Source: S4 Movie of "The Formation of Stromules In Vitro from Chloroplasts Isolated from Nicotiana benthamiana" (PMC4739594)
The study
The authors isolate intact chloroplasts from Nicotiana benthamiana leaves, spin them onto poly-L-lysine-coated coverslips in a perfusion chamber, add different solutions and watch chloroplast shape by confocal microscopy.

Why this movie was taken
It is the real-time record of chloroplasts before and after addition of a concentrated plant extract (the soluble leaf fraction retained by a 100 kDa cutoff filter). The plants express NRIP1 fused to Cerulean, which marks the chloroplast stroma (shown in grey); red is chlorophyll autofluorescence, which marks the thylakoids. One merged panel. The arrows were placed by the authors to mark chloroplasts of interest. Snapshots of 1.7 s were taken every 5 s; the printed clock (min:s) runs from 00:00 to 19:55. In the matching figure the extract goes in at about 1 min. The movie caption gives the scale bar as 30 µm (the bar in the matching figure is given as 15 µm).

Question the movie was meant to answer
Does the shape of isolated chloroplasts change after the extract is added and, if so, how, when and in which chloroplasts?

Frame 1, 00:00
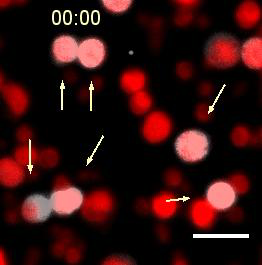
These are chloroplasts taken out of the leaf cell, each a double-membrane envelope enclosing fluid stroma, labelled by NRIP1-Cerulean, and thylakoids, reported by chlorophyll. In leaves, chloroplasts can send out stromules, thin stroma-filled envelope tubules that largely exclude thylakoids; work in cells links them to the cytoskeleton and the ER. Here that surrounding cell is gone, so adding concentrated soluble leaf material tests whether factors from outside can reshape the envelope of an isolated organelle.

Before the extract, the arrowed chloroplasts are mostly rounded, with stroma and chlorophyll overlapping and no tubule resolved on any of them. Two depart from this: one has its thylakoids gathered to one side of a broad stroma-filled region, perhaps a swollen envelope, and its neighbour looks two-lobed, either a constricted plastid or two pressed together. Bulges like these are not stromules, but they are the baseline for judging later change.

Many other bodies show chlorophyll without detectable Cerulean. Probably their envelopes broke during isolation and stroma leaked out, though weak expression or a different focal depth could contribute. Only plastids with retained stroma can report a stromule here. Their diameters, about half the bar, fit a 15 µm bar (roughly 8 µm) better than 30 µm.

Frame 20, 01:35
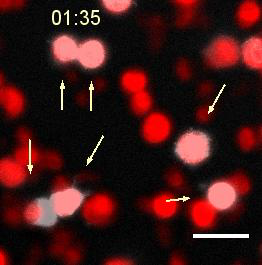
The chloroplast envelopes have begun to push out thin, stroma-filled extensions within about 15 seconds of the extract reaching this field: the Cerulean background is flat until 01:15, first rises at 01:20-01:25 and is already more than half way to its plateau by 01:35. The two-lobed plastid keeps a rounded edge through the first minute, draws it into a point at 01:20-01:25, and by 01:35 bears two fine NRIP1-Cerulean projections without detectable chlorophyll, as expected of early stromules. A fainter projection lies beside the arrowed plastid at lower right, and one of the upper pair has a short spike. The central plastid shows only a ragged rim, but its outline widens from about 8.3 to 8.9 µm between 00:55 and 01:20, before the background rises, so mixing or a focus change on addition may also act.

The projections point in different directions, which argues against simple drag by the inflow. The rounded bodies do not obviously shrink, so gross osmotic collapse is also unlikely. Probably something in the extract acts on the envelope, either pulling it or bending it, without an intact cell. The swollen plastid's stromal bulge has become angular and more separated from its thylakoids, perhaps under the same forces.

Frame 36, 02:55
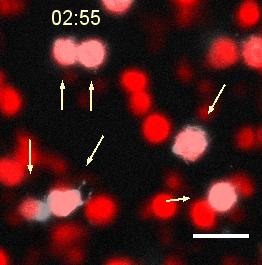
The two-lobed plastid is sustaining its envelope extensions, which now resemble slender stromules. From two pulled-out corners, NRIP1-Cerulean threads reach 4-5 µm, with no detectable chlorophyll. They are beaded, with bright spots joined by barely visible links. The stroma is probably unevenly distributed along a very thin tubule, though parts leaving focus or breaking into vesicles could look similar. The threads change angle between frames, so their outer ends are probably not firmly anchored.

The response is uneven. The central plastid's ragged rim becomes spikier, and from about 02:30 a small chlorophyll-poor stromal bulge appears on one side, so its envelope is now deforming too. The upper pair shows mainly a fuzzy edge, with one fine spike on its larger member by 02:55, and the faint projection beside the lower-right plastid is no longer visible, having retracted or left focus. The swollen plastid's stromal region narrows, especially after 02:15; stroma may have been redistributed or lost, or the plastid may have rotated.

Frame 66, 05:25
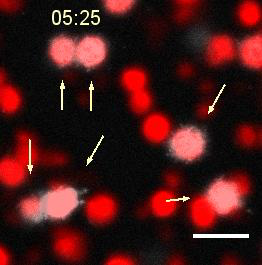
The response is spreading to chloroplasts that had hardly reacted, as many short envelope protrusions and, on the lower-right plastid, the start of a longer thread. That plastid, still smooth at 02:55, roughens from about 04:10; from 04:40 a faint NRIP1-Cerulean thread leaves one corner, and at 05:25 a bright bead lies just beyond it, next to a ragged, stroma-labelled fringe. The upper pair also bears fine points by 04:30-05:25. The central plastid's side bulge is reabsorbed or turned out of view by 04:10, leaving fine spikes around most of its rim. Such dispersed deformation fits something in the extract acting at many envelope sites, probably with different delays per plastid. It is hard to explain by flow drag, which would favour one side.

The two-lobed plastid loses its notch but keeps two beaded projections; they swing into a more parallel orientation without clear net growth, so extension has stalled or is balanced by retraction.

The central plastid and the smaller of the upper pair look slightly larger (7.7 to 8.0 and 6.6 to 7.1 µm), with dimmer, grainier NRIP1-Cerulean. Swelling that dilutes the stroma, slow leakage, a focus shift or bleaching could each explain this; the Cerulean background fades over the same minutes. The swollen plastid's stroma now spreads more diffusely around its thylakoids, so the earlier narrowing was not lasting loss.

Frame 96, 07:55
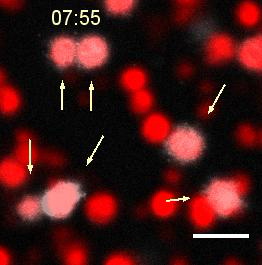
The chloroplasts now diverge: the two-lobed plastid shortens its extensions while the lower-right plastid sends out a long one. The outlying beads of the two-lobed plastid present at 05:25 are mostly gone by 06:15, leaving stubby NRIP1-Cerulean projections through 07:55. Retraction is likely, though thread breakage or tilting out of focus could look the same. Meanwhile the lower-right plastid's thread keeps leaving the same corner, beaded and changing angle, and at 07:15 it is joined to the envelope and runs at least 4 µm, out of the field. This resembles a thin, swinging stromule; it is not resolved in every frame and is faint by 07:55, probably because it moves through focus.

The central and lower-right plastids also keep ragged, stroma-labelled fringes, now broader and more diffuse, while their bodies grow grainier. The upper pair holds fine points around both rims. Partial stromal leakage could add to the blur, but discrete points favour real envelope deformation.

The stroma beside the small, supposedly swollen plastid becomes a smooth crescent against its larger neighbour, with a dark gap opening by 07:55. That bulge may therefore have belonged at least partly to the two-lobed plastid, which weakens the earlier reading of one swollen envelope.

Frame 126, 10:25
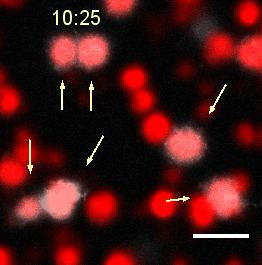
The chloroplasts now mostly maintain their deformed envelopes: fringes persist on the central, upper and lower-right plastids without general growth or collapse. The two-lobed plastid keeps a short NRIP1-Cerulean projection that looks forked near 09:10, a single spike by 09:35 and beaded again at 10:25. It is therefore still flexible, and the earlier shortening did not end in full retraction. Tilting through focus could produce some of this variation.

On its opposite side, the stromal crescent sharpens from 08:20 into a wedge pointing at the small plastid, probably because its envelope is pulled or adheres there. The small plastid meanwhile gains a diffuse stromal fringe on its far side, which supports two separate deforming plastids, although slow leakage could also blur that edge.

The lower-right plastid shows its thin thread again, beaded at 08:15-08:20 and from 10:10 to 10:25, at the corner where it ran out earlier. At 10:25 it is faint and broken. A single long-lived stromule dipping in and out of focus is likely, though repeated extension and retraction would look the same.

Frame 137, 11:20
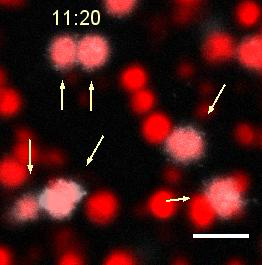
The two-lobed chloroplast may be reshaping the base of its extension rather than lengthening it. Its fine NRIP1-Cerulean projection alternates between beaded and single-spiked until about 11:10, then by 11:20 rises from a broader, tapered shoulder of stroma with little chlorophyll. The envelope could be drawn out there, letting stroma flow into the cone while the thylakoids stay behind. A slight roll could expose more of this side, and the focal plane also begins to move from about 11:10, as unlabelled chlorophyll bodies at several depths brighten. The opposite wedge persists and widens a little, while some chlorophyll at the upper edge lacks overlying stroma. Stroma may therefore be redistributing within the envelope, with no sign of wholesale loss.

The small neighbour keeps its diffuse stromal fringe on the far side, with its chlorophyll body somewhat dimmer, so leakage or defocus remains possible. The central, upper and lower-right plastids hold their ragged rims. The lower-right plastid's thread is seen as a faint line from its corner at 10:35 and again, beaded, at 11:20, so it is probably a stromule attached to this plastid rather than a passing particle.

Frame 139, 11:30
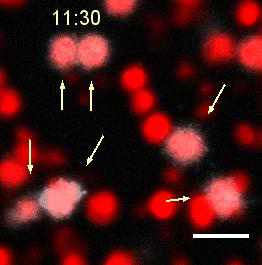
The chloroplasts hold their deformed envelopes over these ten seconds, with no new extension or retraction that stands out from focus change. The two-lobed plastid keeps its tapered stromal shoulder, and the projection at its tip goes from a smooth point at 11:25 to a small bead on a narrow neck at 11:30; the tip may be flexing, but focus moves between these frames.

Many chlorophyll bodies dim together at 11:25, then by 11:30 most are brighter than before while a few stay dimmer, so the view passes through one depth and settles at a slightly different one. The small neighbour's far-side stroma brightens into a more compact lobe in that single frame, then blurs again, which favours an envelope bulge at another depth over leaked stroma. The lower-right plastid's thread runs from its rim as a fine line for at least 4 µm at 11:25 and is fainter but still attached at 11:30. It shows at more than one focal depth, which strengthens the case for a thin stromule. Some of the earlier flicker in threads and fringes probably also reflects focus.

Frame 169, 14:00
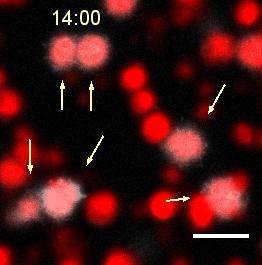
The two-lobed chloroplast changes its stromal wedge abruptly at the end of this interval and takes on the ragged rim already seen on the others. The wedge facing the small plastid stays pointed and chlorophyll-free through 13:55; five seconds later, at 14:00, a fuzzy fringe with fine points replaces it. A pull or adhesion that drew the envelope out may have let go, which would fit so quick a change. The area of chlorophyll-free stroma on that side does not fall, which argues against a leak; the same stroma has probably changed shape, though a slight roll could contribute.

On the opposite side the projection persists: its beads shift position until about 13:10, then it shortens to a tapered spike by 14:00. This again suggests a flexible tip on a stable base. The small neighbour's stroma becomes more diffuse, with faint specks toward the larger plastid from 13:10. The other arrowed plastids keep their fringes. The lower-right plastid's thread is still extended at 11:50, looks curled close to the rim at 12:50-13:15, and is not visible at 14:00, through retraction or loss of focus.

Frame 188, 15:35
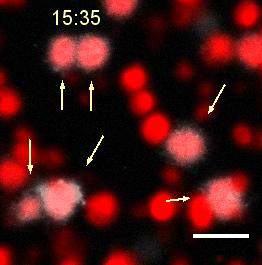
The two-lobed chloroplast pushes its envelope out again beside the small plastid, so the change at 14:00 was a rearrangement rather than a collapse. By 14:05-14:10 a chlorophyll-free stromal bulge stands about a micrometre further round the rim than the old wedge and is somewhat larger. It persists to 15:35 with a ragged, uneven edge where the earlier wedge was smooth. Stroma has probably flowed along a loose, flexible pocket of envelope. A small roll of the plastid could also move it, but a simple local leak now fits less well, since leaked stroma should not return.

On the opposite side, the tapered projection holds until about 14:30, then thins. It looks forked near 15:20 and ends as a small bent bead at 15:35, so its tip keeps remodelling without net growth.

The small neighbour's far-side stroma fades, through retraction, slow leakage, bleaching or defocus. The other arrowed plastids keep their fringes, so the deformation is sustained but the individual shapes are not fixed.

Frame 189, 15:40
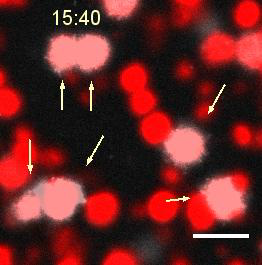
The chloroplasts probably did not change shape in these five seconds. Chlorophyll, NRIP1-Cerulean and the background all brighten together, as a detector or display change would cause, so the larger, smoother bodies are not evidence of swelling or of stroma refilling.

The brighter view does reveal dim stroma. On the two-lobed plastid, the small bead at the projection's tip now sits at the end of a continuous stromal taper, which supports beads linked by thin, dim tubule rather than detached vesicles. The opposite bulge fills out and reaches the small neighbour, but overlap would look the same as contact, so it does not show that the envelopes are joined. The neighbour itself clearly retains stroma, so its recent fading was probably not a large leak.

Many chlorophyll bodies still show no obvious Cerulean, which fits lost stroma better than merely weak signal. No long stromule emerges from the other arrowed plastids, so their response at this focal depth remains mostly short fringes.

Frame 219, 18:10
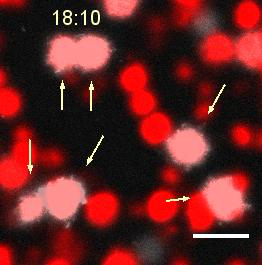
The chloroplasts are still remodelling their envelopes some 17 minutes after the extract, with new fine protrusions appearing on rims as older bulges shrink. Through 17:45 the two-lobed plastid keeps its short projection, which swings between a beaded neck and a stub without lengthening. From about 17:55 a thin NRIP1-Cerulean thread stands out from a side that had been smooth, and by 18:10 the bulge toward the small plastid has narrowed. Stroma may be moving from one deformed region to others, though a roll or focus change could hide one and reveal the other.

The lower-right plastid again projects a blunt point of about 2 µm at 17:25, at the corner that bore its earlier thread, and short spikes sharpen on the central and upper plastids. Envelopes remain deformable, and the same site can extend more than once, but no long stromule forms here.

The two-lobed, small and central plastids shift by roughly 0.3-0.6 µm, while chlorophyll-only neighbours stay put. This argues against stage drift; these stroma-filled plastids are probably held more loosely on the coverslip.

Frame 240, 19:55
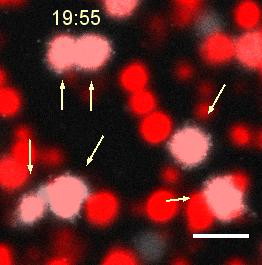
The chloroplasts end the recording with their envelopes still deformed and changing, almost 19 minutes after the extract. The two-lobed plastid's new NRIP1-Cerulean thread comes and goes: it is unclear at 18:30, beaded at 19:00, short at 19:30-19:40 and no longer resolved by 19:55, through retraction or tilting out of focus. Its older projection becomes a short taper against the chlorophyll-only neighbour. The lower-right plastid extends again from its usual corner, with a stubby attached projection at 18:40-19:35 and a bead just beyond the rim at 19:55, which supports a recurrent extension there rather than a separate particle.

The two-lobed and central plastids creep by another 0.5-0.7 µm while nearby chlorophyll-only bodies stay put, which again suggests looser attachment. As the two-lobed plastid moves away from the small one, its stromal bulge still spans the widening gap. The envelope may adhere there and be stretched, though overlap remains possible. The central and upper plastids keep short, changing points.

Isolated chloroplasts can therefore deform without an intact cell, but unevenly and mostly as short protrusions. This movie alone cannot identify the active component or exclude an effect of adding any solution.

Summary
An isolated chloroplast is an envelope holding stroma (NRIP1-Cerulean) around thylakoids (chlorophyll). Because the envelope can deform separately from the thylakoids, stroma can enter bulges and thin tubules that lack chlorophyll.

For about the first minute the arrowed plastids are mostly rounded. The background rises at 01:20-01:25, as the extract probably reaches the field. By 01:35 the two-lobed plastid bears fine stromal projections, and by 02:55 these are beaded threads 4-5 µm long, resembling short stromules. They stall around 05:25 and shorten by 06:15–07:55, then keep changing shape. The central plastid is ragged from about 01:20, the upper pair bears fine points by 04:30–05:25, and the lower-right plastid develops a fringe from 04:10. From 04:40 the lower-right plastid also sends a thin thread from one corner; it is joined to the rim and at least 4 µm long at 07:15 and 11:25, and shorter extensions recur there to the end. A stromal wedge on the two-lobed plastid loses its point at 14:00 and re-forms further round the rim by 14:10. A new thread appears by 18:10 and is no longer resolved at 19:55.

Probably something in the extract pulls or bends the envelope, or loosens it, at many sites. The general brightening from 15:40 onward is not biological, and focus shifts lastingly at about 11:10–11:30.

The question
Yes, shape changes after the extract, so the movie answers the descriptive question fairly clearly, but the cause only partly. Rounded plastids at 00:00 contrast with threads at 01:35–02:55, 07:15 and 11:25 and with fringes from 05:25 on. Onset ranges from seconds after the extract reaches the field to about three minutes later. The two-lobed plastid responds first; the lower-right one later forms a thread of similar length, while the central and upper plastids mostly form short protrusions. The small neighbour is ambiguous because its bulge overlaps the larger plastid. Plastids without detectable Cerulean cannot report stromules. This movie has no comparison of its own. In the companion movie with heat-inactivated extract most stroma-filled plastids stay smooth, with a few early points, while apyrase-treated extract still gives fringes. A heat-sensitive component is therefore likely, but these are single fields, and isolated chloroplasts have been reported to form stromules in vitro, a few of them spontaneously (PMC5815851).

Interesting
1. The stromal wedge between the two neighbouring plastids loses its point within five seconds (13:55–14:00) and a larger bulge stands about 1 µm further round the rim by 14:10, without loss of chlorophyll-free stroma; a bulge still spans the gap at 19:55. Sudden release of an adhesion could do this, or a roll. Confidence is moderate for rearrangement, low for adhesion. Test with z-stacks, an envelope marker, and photobleaching to look for stromal exchange.

2. The central plastid and the smaller of the upper pair enlarge (7.7 to 8.7 and 6.6 to 7.5 µm) between 02:55 and 11:25, with dimmer stroma, before the brightening; the larger upper one grows only about 5%. Mild swelling could accompany protrusion, but with heat-inactivated extract some plastids also swell while keeping smooth rims, so swelling alone does not make fringes. Confidence is low to moderate, since fringes, bleaching and focus affect the outline. Test by measuring volume in 3D while varying osmolarity, with and without extract.

3. An unarrowed plastid at upper right has a broad stromal halo at 00:00 that fades by about 02:25; from about 03:45 a faint, separate stromal cloud lies beside its chlorophyll and stays. It may have shed a stroma-filled vesicle, or a bulge may lie out of focus. Confidence is low. Test with fast z-stacks and an envelope marker.

